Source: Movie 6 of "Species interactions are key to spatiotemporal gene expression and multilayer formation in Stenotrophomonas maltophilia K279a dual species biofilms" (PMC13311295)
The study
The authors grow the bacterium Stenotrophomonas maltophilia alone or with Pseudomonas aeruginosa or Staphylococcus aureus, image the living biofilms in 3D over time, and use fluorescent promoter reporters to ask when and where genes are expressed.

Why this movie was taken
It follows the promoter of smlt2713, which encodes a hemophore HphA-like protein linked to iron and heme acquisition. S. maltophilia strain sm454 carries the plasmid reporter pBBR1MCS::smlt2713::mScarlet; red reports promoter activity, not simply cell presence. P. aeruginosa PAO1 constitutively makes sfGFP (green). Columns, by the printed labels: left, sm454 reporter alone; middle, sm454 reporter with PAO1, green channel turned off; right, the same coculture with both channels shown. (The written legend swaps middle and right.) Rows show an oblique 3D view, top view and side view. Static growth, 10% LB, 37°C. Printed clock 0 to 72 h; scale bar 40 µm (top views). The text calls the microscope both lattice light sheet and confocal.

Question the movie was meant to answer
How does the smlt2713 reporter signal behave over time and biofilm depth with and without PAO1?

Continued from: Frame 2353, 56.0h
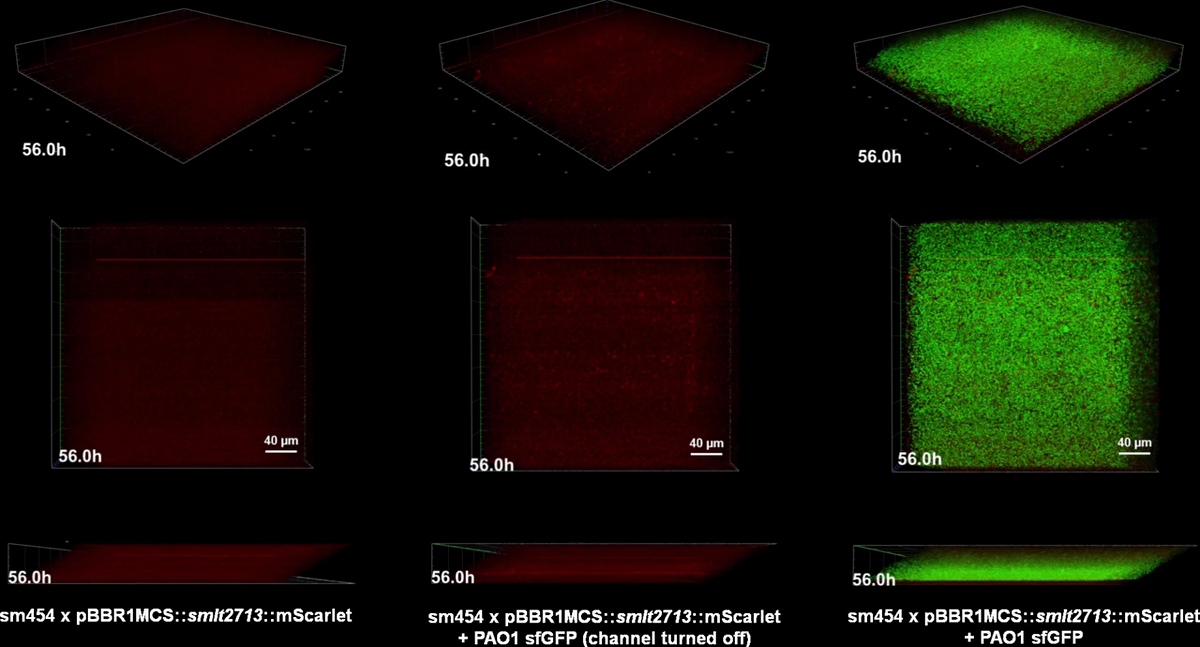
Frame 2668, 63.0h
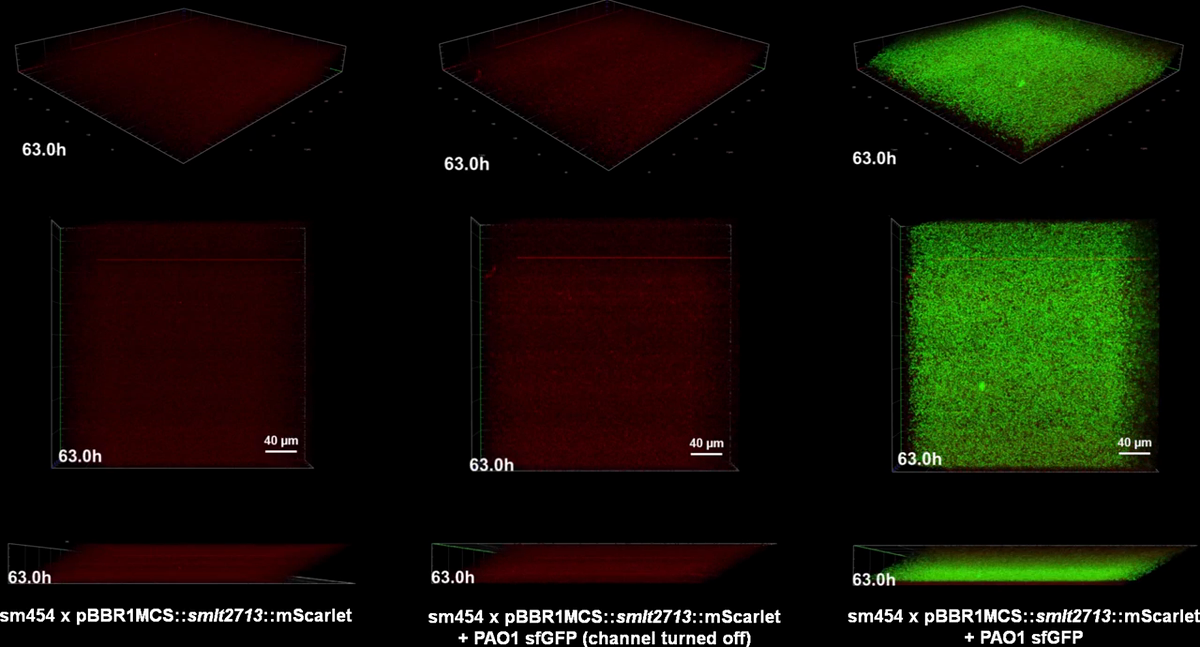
*S. maltophilia*'s smlt2713 response fades almost into background in coculture. The few brighter foci still visible at 56 h are mostly lost by 63 h, leaving a faint fine grain, and the basal band barely stands out in the side view. The cluster at the field's edge persists but looks dimmer. This continued slow loss fits old mScarlet disappearing through occasional division, cell death or detachment with little new transcription; bleaching could contribute, and the reporter cannot separate a silent cell from a missing one.

PAO1 maintains its dense basal carpet without clear expansion, consistent with little net growth. One compact, bright clump is present at 63 h but not at 62 h, which again fits an aggregate arriving from the fluid better than growth in place.

Alone, the reporter's haze drops out across much of the field around 59.5 h and exposes only isolated specks. That is good evidence against a detectable expressing population hidden beneath it, though silent *S. maltophilia* may still be there.

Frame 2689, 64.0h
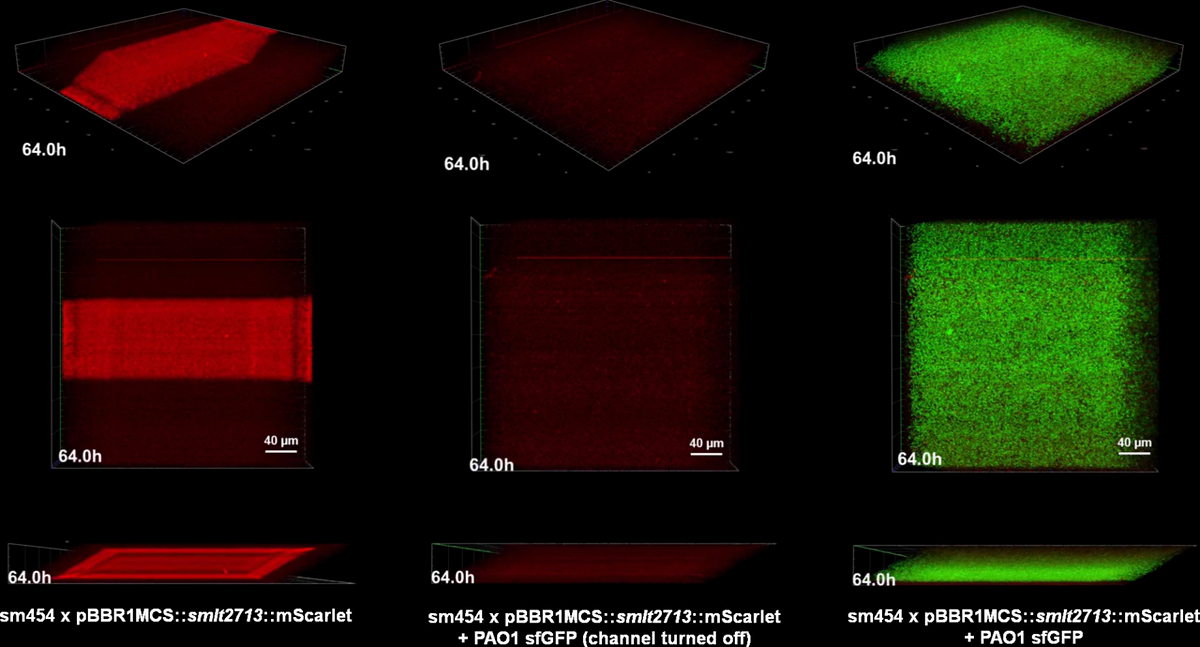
The mixed biofilm stays in its late, low-activity state. In coculture, *S. maltophilia*'s smlt2713 signal is little more than faint grain and does not change measurably over this hour. The hooked cluster at the field's edge is still in place.

PAO1's basal carpet holds steady. Its bright clump appears about 40 µm away at 63.5 h, now two-lobed, and a smaller one lies roughly as far again in a similar direction at 64 h. This could be one loosely held aggregate drifting and shedding cells, or different aggregates settling briefly; neither fits a fixed microcolony.

The reporter-only community has not switched on. Its intense block at 64 h fills a straight-edged strip through the imaged depth, with nested rectangular outlines in side view, and was absent half an hour earlier. That is an acquisition fault like the one at 35.5 h, since promoter induction would brighten cells.

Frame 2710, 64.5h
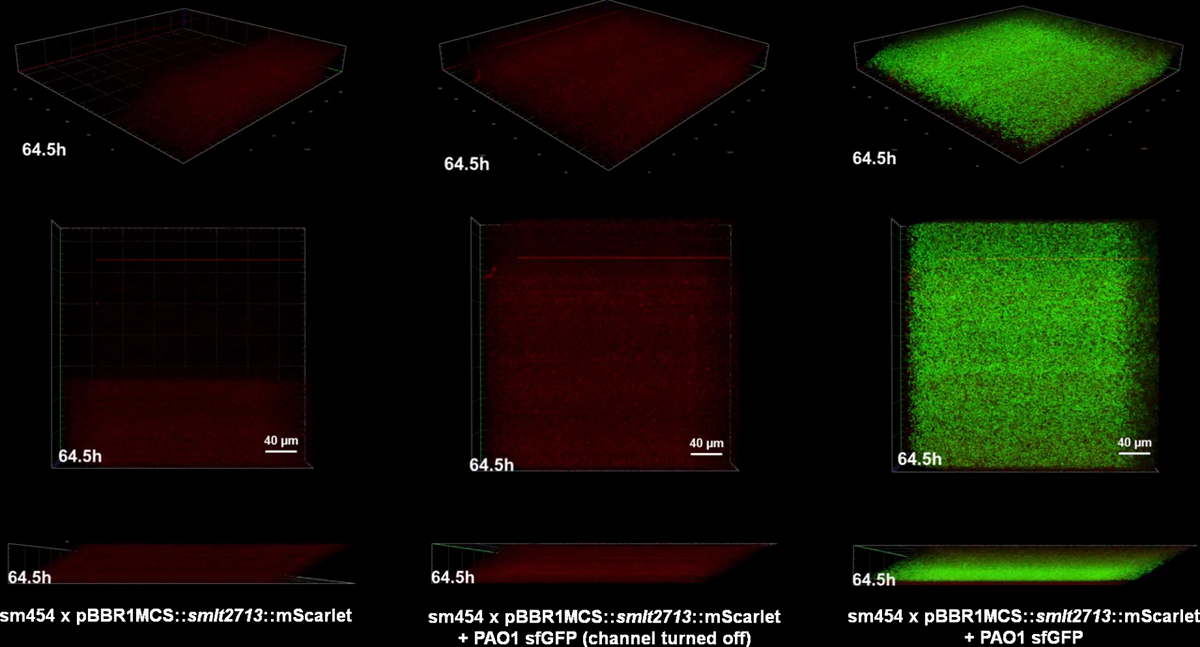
The mixed biofilm does not change measurably in this half hour. *S. maltophilia*'s dim, grainy smlt2713 signal in coculture stays level, as does its diffuse background, so there is neither renewed promoter activity nor further detectable loss. That fits old mScarlet held in cells that barely divide, though weak ongoing transcription remains possible.

PAO1 keeps its dense basal carpet, but the small clump seen at 64 h is no longer there. An aggregate that detached, drifted on or broke up would explain this; only loose attachment is really supported.

In the reporter-only community, the intense block vanishes and the haze drops out over roughly two-thirds of the field, exposing barely a speck. mScarlet made by cells could not disappear so quickly, so no detectable expressing population was hidden there, although silent *S. maltophilia* would remain invisible.

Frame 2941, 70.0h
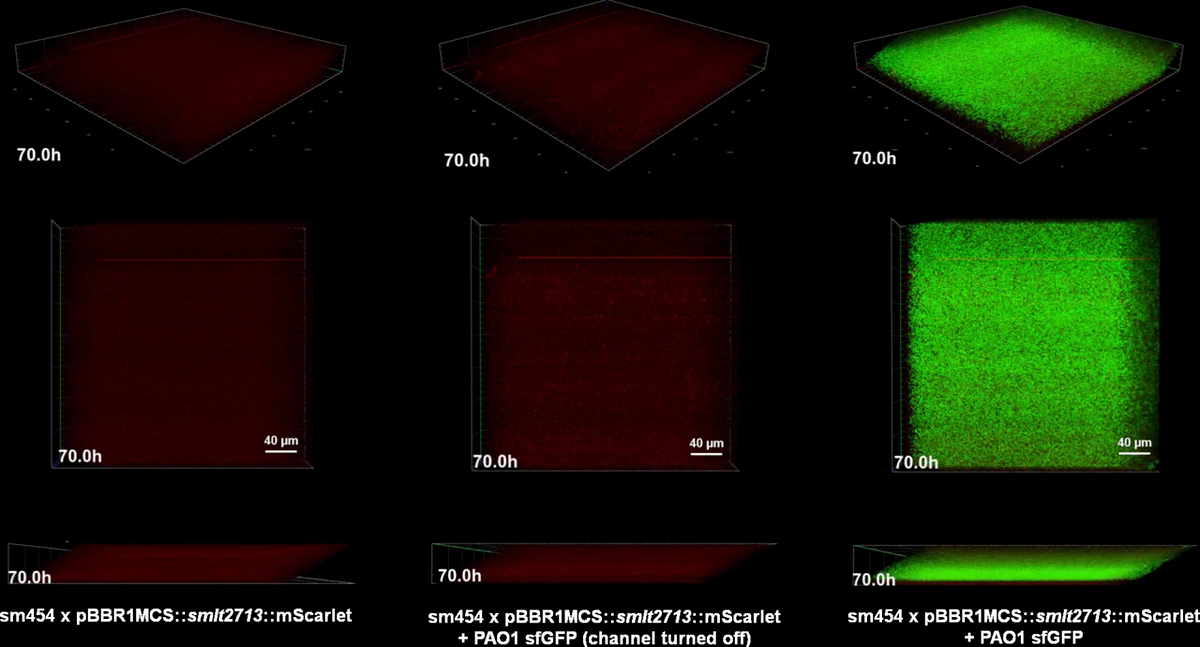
PAO1 strengthens its hold again late in the biofilm's life. From about 66 h its basal carpet gradually brightens and the dark gaps between cells close, until by 70 h the layer is nearly continuous. The gain is proportionally larger above the base than within it, so PAO1 signal is also extending upward in the side view. The change is progressive, unlike flicker. Slow division, upward growth or settling of cells from the fluid would explain it, but stable sfGFP accumulating in non-dividing cells, scattered light or better detection could contribute.

*S. maltophilia* shows no renewed smlt2713 response to this denser neighbour: viewed without PAO1's signal, its reporter remains faint grain. PAO1 abundance alone therefore does not sustain detectable reporter signal at this stage, perhaps because few responsive *S. maltophilia* remain or their metabolism has slowed.

Alone, the reporter's haze drops out and returns between 69 and 70 h without revealing an expressing population.

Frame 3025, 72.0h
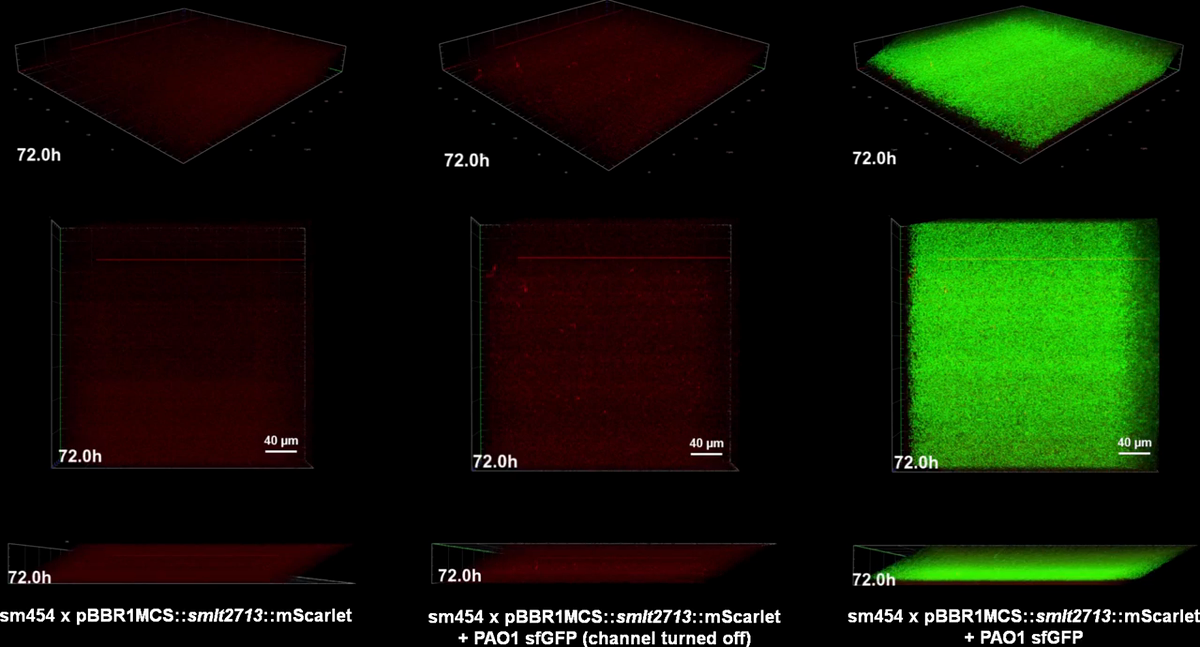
PAO1 continues to consolidate and thicken its layer to the end of the recording. sfGFP brightens at successive time points from 70 to 72 h, remaining gaps fill, and signal above the base grows proportionally more than the basal band. Late division, upward growth, settling cells or sfGFP accumulation all fit, but near-saturated basal signal and scattered light make the added height and biomass uncertain.

*S. maltophilia* shows a few sharper smlt2713 foci by 71.5 to 72 h, including a small group near the persistent edge cluster. Some differ in position between time points, so drifting or newly settled cells that already carry mScarlet are as likely as local reactivation. There is no return to the widespread response.

Alone, the reporter still gives only shifting, straight-edged haze. Over 72 h, smlt2713 reporter signal therefore appears as a mainly basal pulse in coculture, rising from about 14 h, peaking near 27 h and then fading, mostly by 40 h. Iron competition could explain its onset, but the movie measures neither iron nor *S. maltophilia* numbers.

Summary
*S. maltophilia* can switch on smlt2713, a hemophore-like gene probably used to capture heme when iron is scarce. In this movie it did so detectably only beside PAO1. PAO1 began at 0 h as scattered attached rods, thinned by 3 h and formed clusters by 6 to 9 h. Reporter foci appeared among the expanding PAO1 cells from about 14 h, spread through the mixed layer by 22 to 26 h and peaked near 27 h. They were already declining when PAO1 surged from 29.5 to 32 h, starting as a thin sheet at the base. Foci dropped to little over half by 35 h, fell again from 37 to 40 h as PAO1 filled in above, and were almost lost in background by 63 h, with a few sharper ones at 71.5 to 72 h. PAO1 brightened again from about 66 h. Siderophore competition probably raised iron demand at first, but oxygen loss, stress or better attachment of *S. maltophilia* could also explain the onset. Dilution of stable mScarlet, loss or burial of cells, and bleaching could all contribute to the fade.

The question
The movie answers this partly. Over time, coculture gives a clear pulse: no resolved foci at 0 h, lasting onset near 14 h, a peak near 27 h, then decline, mostly complete by 40 h. A straight-edged patch of foci at 3.5 h lasts one time point and is not induction. Alone, the reporter shows no convincing expressing population; the intense blocks at 35.5 and 64 h are acquisition faults. In depth, coculture signal forms a low band that coincides with PAO1's densest level at 18 to 26 h. From about 30 to 36 h it is densest just above a new basal PAO1 sheet, while PAO1 also reaches higher than the reporter. Finer layering is unresolved because background fills the volume. Without a constitutive *S. maltophilia* marker, promoter output per cell cannot be separated from cell number, and stable mScarlet hides when transcription stopped.

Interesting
First, the reporter begins to fall about two hours before PAO1's surge, then falls faster from 37 h as PAO1 expands upward, so the response does not scale with PAO1 abundance. In earlier work under similar static conditions, PAO1 took over mixed biofilms with strain K279a, from 24:76 (K279a to PAO1) at 24 h to 7:93 at 72 h (PMC10714729), so loss of *S. maltophilia* is plausible. In the companion movie a different reporter, smlt4401 in K279a, also peaks at about 32 h in coculture and then dims, so the fade may not be specific to heme capture. I am fairly sure of the timing, unsure of the cause. A constitutive *S. maltophilia* marker, viable counts and a short-lived reporter would separate these; added iron or a siderophore-deficient PAO1 would test iron competition.

Second, expression is uneven at 35 h, with bright foci among dimmer signal. These could be slow-dividing cells retaining mScarlet, a protected niche, or simply denser clumps; confidence in the cause is low. A hooked cluster at the field's edge lasts to the end but was there in the first half hour, so it may be a fixed particle and says little about the response. Single-cell tracking with photobleaching and recovery would reveal new synthesis.

Third, compact PAO1 clumps appear and vanish between time points late on (41 to 65.5 h), though one stays put from 44.5 to 48.5 h, suggesting loosely attached aggregates that sometimes settle for hours. Confidence is moderate; imaging every minute, with matrix staining and gentle flow, would test whether they drift, settle or disperse.

